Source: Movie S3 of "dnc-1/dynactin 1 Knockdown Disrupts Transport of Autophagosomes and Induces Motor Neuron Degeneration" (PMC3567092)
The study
The authors made C. elegans in which a short hairpin RNA against dnc-1, the worm homolog of the motor-complex protein dynactin 1, is expressed only in ventral motor neurons (acr2 promoter). They compare these worms with control(RNAi) worms and examine movement, neuron shape and transport of cargo along axons.

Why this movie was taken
It is the control example for live imaging of autophagosomes in axons. It shows a primary motor neuron cultured from embryonic cells of control(RNAi) worms. GFP, expressed with the control hairpin, marks the neuron (green). Lgg1::DsRed (red) labels a protein associated with the autophagic membrane; it is diffuse in motor neurons and forms distinct puncta when autophagosomes form. Overlap of the two looks yellow. Single panel, confocal time-lapse, 63x oil objective, room temperature. The methods give 1-2 frames per second; the exact rate and scale of this file are not stated, and the file contains repeated frames.

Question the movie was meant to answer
Do the Lgg1 puncta in the axon of a control neuron move, and if so, how and in which direction?

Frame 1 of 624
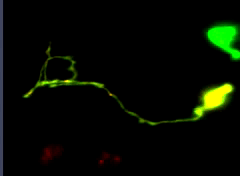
A cultured C. elegans motor neuron has sent one long, thin axon out from its cell body, ending in a thicker distal stretch with fine looping branches, and GFP from the control hairpin fills it throughout. Lgg1, the worm Atg8/LC3 homolog, is soluble until it is lipidated and attached to a growing autophagic membrane, so diffuse Lgg1::DsRed mostly reports the free pool and a compact punctum probably marks an autophagosome. In other neurons, autophagosomes often form in the distal axon and are carried by dynein with dynactin toward microtubule minus ends, usually at the cell body, where lysosomes degrade their contents; kinesins can pull the other way. With dnc-1 intact, this cell shows what that transport looks like normally.

At the start, the soma holds abundant Lgg1 and GFP, too saturated to resolve any puncta there. The axon carries diffuse Lgg1 plus a few local concentrations: a discrete punctum on the thin shaft just proximal to the thick segment, another below the branch loop, and a weaker one near the distal tip. The neighbouring GFP-positive cell has little Lgg1 signal, while the dim DsRed-channel patches without GFP lie outside this neuron and may be other cells or autofluorescent debris. One frame cannot reveal whether any punctum is moving; the shaft punctum is the clearest to follow.

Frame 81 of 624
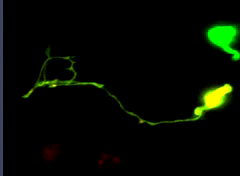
The neuron moves autophagosomes along its axon in a run-and-pause pattern. The Lgg1 punctum on the thin shaft runs toward the soma at once, a little nearer by frame 3 and in a small varicosity by frame 5, covering roughly a third of the thin shaft, as expected if dynein–dynactin is working. It then stays in the varicosity through frame 81, although Lgg1 signal drops throughout the field around frame 17 while GFP does not, so that dimming belongs to the imaging. The pause could mean that motors detached, opposed one another or met an obstacle.

In the distal arbor, the punctum below the loop leaves the thick segment and climbs the side branch, waits on it from 7 to 13, and nears the top by 23. It most simply turns back at 25 and is in the thick segment again by 27, near the far branch base by 33, and on a parallel strand at 81. This single organelle has gone out and back within the arbor, so motors of both directions probably act on it, and it has made no net progress toward the soma.

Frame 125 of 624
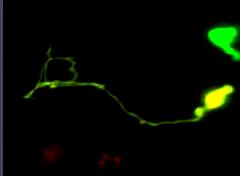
The axon is holding most of its autophagosomes in place during this interval, with one short movement near the distal tip. Lgg1 persists in the shaft varicosity from frame 81 to 125, and the varicosity's slight displacement matches the drift of the whole cell, so this is a sustained pause. The autophagosome could be tethered there, caught in a tug-of-war between dynein and kinesin, or held up by local microtubule ends or crowded organelles; the movie cannot separate these. The punctum on the parallel distal strand also stays within the same short stretch, with small position changes but no directed run.

The Lgg1 focus near the tip behaves differently: it stays in the terminal process through frame 118, then appears closer to the branch junction at frame 125. That displacement exceeds the drift and points toward the soma, so a short dynein-driven step is plausible, although a second focus coming into focus could look the same.

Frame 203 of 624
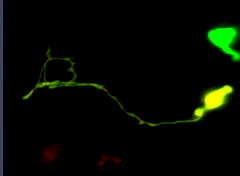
The neuron now exports an autophagosome from its distal arbor, the clearest retrograde transport so far. The Lgg1 punctum on the parallel strand holds through frame 169, is partway along the thick segment at 171, and reaches that segment's proximal end by 173, so it covers the distance in a single fast run. It then hesitates at the junction: it slips back a short way from 181, pokes into the thin shaft at 193, retreats again, and enters the shaft at 203. Dynein-dynactin is the likely motor, with the hesitation perhaps reflecting opposing kinesin or the narrowing axon.

The shaft autophagosome stays in its varicosity through 201, then lies a short way distal to it at 203, leaving the varicosity without obvious Lgg1. Its long pause was therefore reversible, and a brief kinesin-driven step is plausible. Near the tip, Lgg1 is back in the terminal process from 133 onward, so the earlier step toward the soma was not the start of sustained export.

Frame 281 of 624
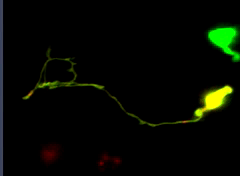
The neuron brings two autophagosomes together in mid-shaft and then sends them opposite ways. The Lgg1 punctum from the varicosity moves distally and the one leaving the arbor moves proximally until they sit almost side by side at frame 205. By 207 one is back at the varicosity and the other still in mid-shaft, so they either passed each other or both reversed; the frames cannot tell which.

The soma-directed one pauses at the bend from 213 to 225, slipping back slightly, then covers much of the proximal axon by 235. It stalls there to 281, shifting back and forth by short steps, still short of the soma. Sustained dynein-dynactin transport probably drives the run, and the small shifts during the stall suggest kinesin is still engaged.

The other returns to the arbor through the thick segment by 217, then most simply travels round the whole side-branch loop, up the near arm at 227, across the top at 233 and down the far strand at 235, and joins the terminal process near the tip by 241. The export was thus only an excursion, unless the two organelles swapped places. The soma's neck gains some Lgg1 signal, but nearby saturation prevents calling it an arrival.

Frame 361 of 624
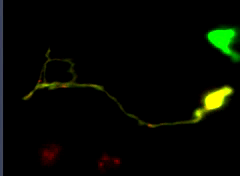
The neuron now sends Lgg1 puncta back out along its axon, so the soma-directed run did not end in delivery. The punctum stalled in the proximal axon reverses at about frame 293, passes the bend by 305, runs up the thin shaft, waits at its distal end from 325 to 329, and settles in the thick distal segment by 347. A kinesin probably drives this run, with motor balance having shifted after the stall.

More Lgg1 follows it out from the soma side by 297. At least one further punctum, near the soma at 307, runs distally up the shaft, comes close behind the first by 327, then turns back. It pauses on the shaft near 347, passes the bend toward the soma by 353, and slips back to the bend by 361, suggesting dynein regained control but not without opposition. It could have left the soma's neck, where Lgg1 was strong at 294; because the two came so close, their identities could be swapped. Opposite movements in one thin shaft argue against cytoplasmic flow.

At the tip, a focus moves to the branch junction by 307, then shifts around a side-branch base and a short way up the far strand.

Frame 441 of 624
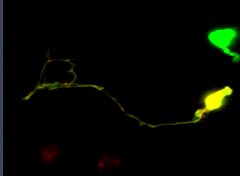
The neuron's axonal autophagosomes keep switching direction, so none is clearly delivered to the soma. The Lgg1 punctum at the bend shuttles across it rather than resting, toward the soma at 365 and again at 375, and back to its distal side by 371 and 387. From 397 it leaves and moves distally up the thin shaft in small, uneven steps to 441, so kinesin may be pulling against dynein still bound to the organelle, or repeatedly detaching.

Near the soma, Lgg1 sits at the start of the axon until 403, shoots out as a streak at 405, nearly reaches the bend by 407, then returns more slowly through 413 and 417 and is gone by 421. The streak may be an organelle moving during the scan, or an elongated one.

In the arbor, the thick-segment punctum goes toward the soma by 369, returns past its start by 377, and comes back to the loop's near base by 391. It then travels round the whole loop, over the top at 397 and down the far strand by 405. A punctum sits at the far corner of the loop from 413, and another runs the opposite way from 423, across the top and down the near arm, entering the thick segment by 435. Both directions are therefore open along the same thin branch.

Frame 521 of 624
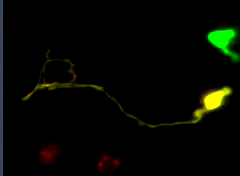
The neuron probably delivers an autophagosome to its soma here, after another reversal, although the arrival itself is hidden by the saturated cell body. The shaft Lgg1 punctum moves distally to near the thick segment by frame 467, then turns back and rests in mid-shaft from 475 to 485, where it had also rested on the way out. It then runs toward the soma, lower on the shaft at 487, at the bend at 491 and in the proximal axon at 493 and 495, and is not seen there as a clear punctum afterwards. Dynein-dynactin taking over from kinesin would explain this fast run. The ordered sequence makes it unlikely that the proximal punctum was a different organelle coming out of the soma. Loss of focus or a stop at the crowded neck could still explain the later absence.

Near the soma, Lgg1 spreads into the axon's start from 445 to 463 and then withdraws. In the arbor, the focus at the loop's corner crosses the top by 467, reaches the opposite arm by 473 and pauses there. The one at that arm's base moves distally by 475, waits, and moves again by 515. Separate behaviours within one arbor suggest each organelle's motors are controlled locally.

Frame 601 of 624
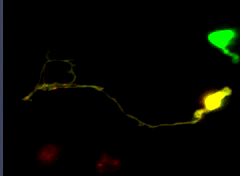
The neuron mainly moves autophagosomes within its arbor, with no net export. The side-branch punctum holds until 539, drops to the branch base by 541, climbs back by 573, and runs down again at 593 into the thick segment by 595, where it stays near the branch base. Another focus shifts a short way toward the soma, onto the parallel strand, by 555 and then stays. Such short shuttling suggests that both motor types remain engaged, while the tip focus stays local.

The thin shaft carries no clear punctum now. Faint Lgg1 patches there, one in mid-shaft around 547 and others nearer the soma by 571, hardly exceed the diffuse level, so a slow dynein-dynactin run is possible but not established. The field blurs gradually until 571 and sharpens at 573, which by itself could make the focus in the soma's neck at about 587 visible. Weak Lgg1 in the proximal axon at 601 may be an organelle that came back out, as others seemed to earlier, but this link is only a guess. With the shaft almost empty after the last soma-directed run, most of the visible autophagosomes are in the distal arbor.

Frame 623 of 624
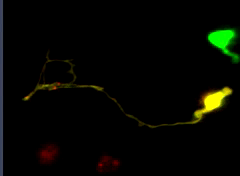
The neuron ends the movie still shuttling its autophagosomes locally, with no net export. In the thick distal segment, the Lgg1 punctum nearer the soma steps a short way distally by about frame 613 and then stays almost opposite the one on the parallel strand, which does not move. Neighbours behaving differently again argue against bulk flow and fit motor control on each organelle, here probably a brief kinesin-driven step.

The weak Lgg1 in the proximal axon fades by about 612, and a faint patch on the thin shaft stays in one place to 623. Neither clearly exceeds the diffuse level, so no run links them. Lgg1 at the tip stays local; it brightens a little in the last frames, but GFP there rises with it, so this is no sign of new autophagosomes.

Overall, this control neuron's autophagosomes move both ways, in runs broken by pauses and reversals, with at most tentative deliveries to the soma. That is the baseline for judging dnc-1 knockdown; the motors responsible remain inferred.

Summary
Autophagosomes enclose cytoplasm for degradation, and axons depend on motors to bring them to lysosomes, which are most abundant near the soma. In this neuron, Lgg1 puncta, probably autophagosomes, moved both ways in runs broken by pauses. Times are frame numbers; the file holds about 250 distinct images, so about 2–4 minutes if they were taken at 1–2 per second. One punctum ran from the upper shaft to a varicosity by 5, then stayed until 201. A second left the arbor, met it in mid-shaft at 205, and the two separated: one ran toward the soma by 235 and stalled until 291, while the other went back and round the side-branch loop to the tip by 241. The stalled one then ran back to the distal segment by 347. Another came up the shaft behind it, turned back, shuttled across the bend (361–397), and went distally until 467. It then ran toward the soma at 485–495 and may have been delivered, but the saturated soma hides arrivals. Puncta went round the loop in both directions (391–473), while Lgg1 near the tip stayed mostly local. Dynein-dynactin and kinesin are the likely opposing motors; neither was imaged.

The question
Yes, the Lgg1 puncta move, in both directions, with long pauses and reversals. The clearest evidence is the soma-directed runs at 225–235 and 485–495 and the outward run at 293–347, which took roughly 11–22 seconds at the stated rate to cover most of the axon. Frames 5–201 show a long stop at one varicosity. Neighbouring puncta behaved differently, which argues against bulk flow or drift. The movie answers clearly that they move and that movement is bidirectional, but only partly answers how. Puncta that met (205, 327) could have swapped identity. Absolute speed, net directional bias and final delivery cannot be established from this one cell. In the matching dnc-1 knockdown movie, bright axonal puncta mostly stay near one place with only occasional longer excursions; with one cell each, this is an illustration rather than a test.

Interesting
1. Puncta reverse in mid-axon, including after the stall near the soma (281–347). In mammalian neurons, autophagosomes are described as moving only toward the soma once they have fused with late endosomes (PMC5235353). These may be immature, with kinesin still engaged, or microtubule polarity may be mixed; dynein-dynactin and a kinesin on one vesicle are enough to give runs, pauses and reversals (PMC10662051). Confidence: high for reversals, low for the cause. Test: an acidification-sensitive Lgg1 reporter, plus EB-protein comets for polarity.

2. Puncta stop repeatedly at the same places: just distal to the bend (221–225, 307, 371, 387–395), in mid-shaft (205–209, 453–461, 475–485) and on the loop's near arm (7–13, 473–515, 573–589). Microtubule ends, crowded organelles or local tethering could cause this. Confidence: moderate that the sites recur. Test: map many stops against microtubule, mitochondrial and lysosomal markers.

3. Some puncta circle the side-branch loop and return to the thick segment or tip instead of leaving (227–241, 391–405, 423–435). Such local circulation may keep new autophagosomes in the arbor until dynein dominates. Confidence: moderate for the paths, low for the purpose. Test: photoconvert one arbor punctum and follow when it leaves, with a late-endosome marker.

